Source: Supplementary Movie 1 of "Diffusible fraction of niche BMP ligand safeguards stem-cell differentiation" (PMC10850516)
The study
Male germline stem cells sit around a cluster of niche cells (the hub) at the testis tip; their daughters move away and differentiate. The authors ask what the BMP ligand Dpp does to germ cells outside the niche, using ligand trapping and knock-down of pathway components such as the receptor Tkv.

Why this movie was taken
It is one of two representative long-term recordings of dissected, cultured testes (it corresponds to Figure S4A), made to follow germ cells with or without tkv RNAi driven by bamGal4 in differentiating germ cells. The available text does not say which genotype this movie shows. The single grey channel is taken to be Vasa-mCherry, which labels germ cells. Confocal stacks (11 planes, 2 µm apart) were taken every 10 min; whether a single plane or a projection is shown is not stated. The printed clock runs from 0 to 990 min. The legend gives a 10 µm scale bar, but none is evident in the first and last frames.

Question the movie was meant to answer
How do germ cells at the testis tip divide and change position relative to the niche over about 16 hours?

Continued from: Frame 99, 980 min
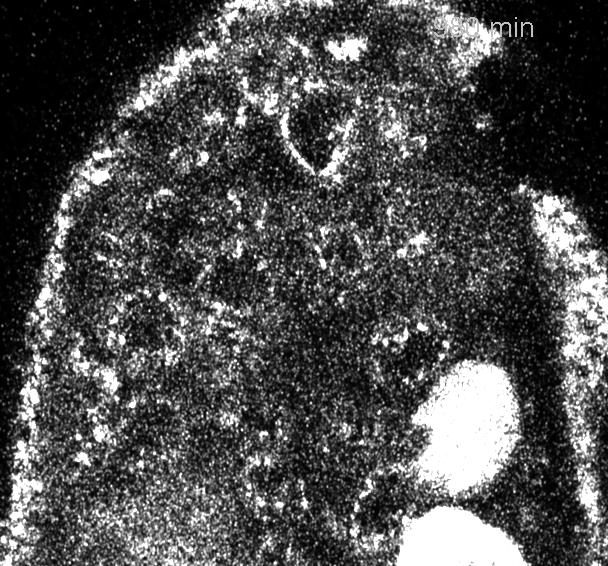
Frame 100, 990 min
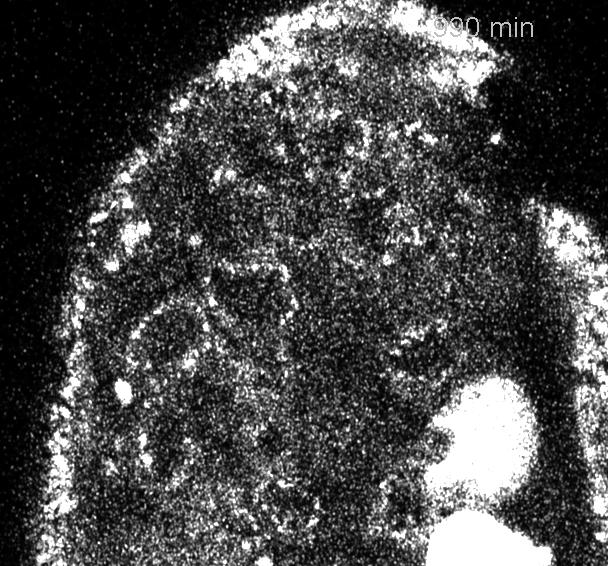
The testis tip shifts once more, its intact flank moving inward and its apex coming back into view, so germ cells travel with the tissue rather than relative to the niche. The teardrop-shaped nucleus near the apex leaves the section. On the intact flank, one nuage ring is now joined by a large, angular one that is incomplete on its basal side. Two daughters of a division within 10 min should be smaller and derive from a visible mitosis, so these are probably neighbouring interphase cells, perhaps cyst sisters.

The third dying germ cell or small cyst stays whole. Its notch is deeper and holds tissue-like grey material, which favours indentation by a neighbouring cell over a remnant nucleus, though engulfment is unproven. The living nucleus apical to it narrows to a slit, from squeezing or a grazing section.

Over 16.5 hours, then, this movie shows probable local germ cell death with slow or no clearance, but no traceable division or return to the niche.

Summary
The testis tip is a production line: hub signals, including Dpp, maintain attached stem cells, and displaced daughters divide as linked cysts enclosed by somatic cyst cells. In later work from the same field, Dpp that diffuses beyond the hub instead promotes differentiation and limits return to the niche (PMC12458193). Here most germ cells appear to be in interphase at 0 min, their Vasa nuage ringing intact nuclei; the presumed hub leaves the section by about 60 min. The clearest activity is probable germ cell death. One large Vasa-filled body is present from the start. A neighbouring cyst, a rosette of nuclei at 260 min, loses its nuage and nuclear outlines from about 300 to 370 min while its diffuse Vasa nearly doubles; it is nearly spherical by 500-530 min and recognisable to 900 min. A brighter basal body with one Vasa-poor compartment is seen from 460 to 670 min and probably again from 740 min; whether it is the first body is unclear. A third body appears at 560 min and is saturated by 880 min. The last two stay unfragmented to 990 min. Living germ cells nearby mostly keep their nuage and are squeezed reversibly as the whole tip rocks, probably through sheath contraction. Fewer clear rings remain at 990 min, from cell loss, bleaching, declining health or a changed section.

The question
The movie answers this only in small part. Germ cells change position mainly because the tissue moves: neighbouring nuclei and flank shift together at 80, 460 and 940-990 min. Rings appear near the apex at 150, 300, 530 and 890 min, but none can be followed there from a more distant position, and the hub is unmarked. No nucleus can be traced through loss of its ring into two daughters. The best candidate, a large ring that becomes a bead disc at 640-660 min and is followed by two small rings, is probably a section sliding off a nucleus, because a similar pair lay nearby at 610-630 min. Divisions and returns to the niche may therefore have been missed rather than absent. With the genotype unknown, the movie cannot show what Tkv loss does. Similar Vasa-filled bodies occur in the paper's companion movie, and nearly all adult testes have some spontaneous germ cell death (PMC9205596), so death here need not reflect genotype.

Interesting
1. Germ cells probably die as whole cysts. In the second cyst (300-530 min) nuclei blur together and the contents become uniform, suggesting loss of internal boundaries. I am moderately confident: the signal rises steadily in one place, though a different cyst entering the section is the alternative. A membrane marker, a nuclear envelope marker and a death stain would test it.

2. Dead cells may be digested while still bright. The second cyst lasts about 9 h after filling, whereas a debris-filled phagosome faded after about 5 h in other work (PMC9205596). But mCherry resists acid and can outlast degradation, and the notch at 970-990 min could be a cyst cell indenting its prey. Confidence is low. Labelled cyst cells, LysoTracker and a pH-sensitive Vasa fusion would separate engulfment from delayed clearance; an unlabelled control would exclude autofluorescence.

3. Sheath contraction may move germ cells. The serrated flank at 220, 370 and 870 min implies motion during a scan. I am fairly confident of fast, recurrent motion, less of its cause. A muscle calcium reporter, faster imaging and a contraction blocker would test it and improve tracking.

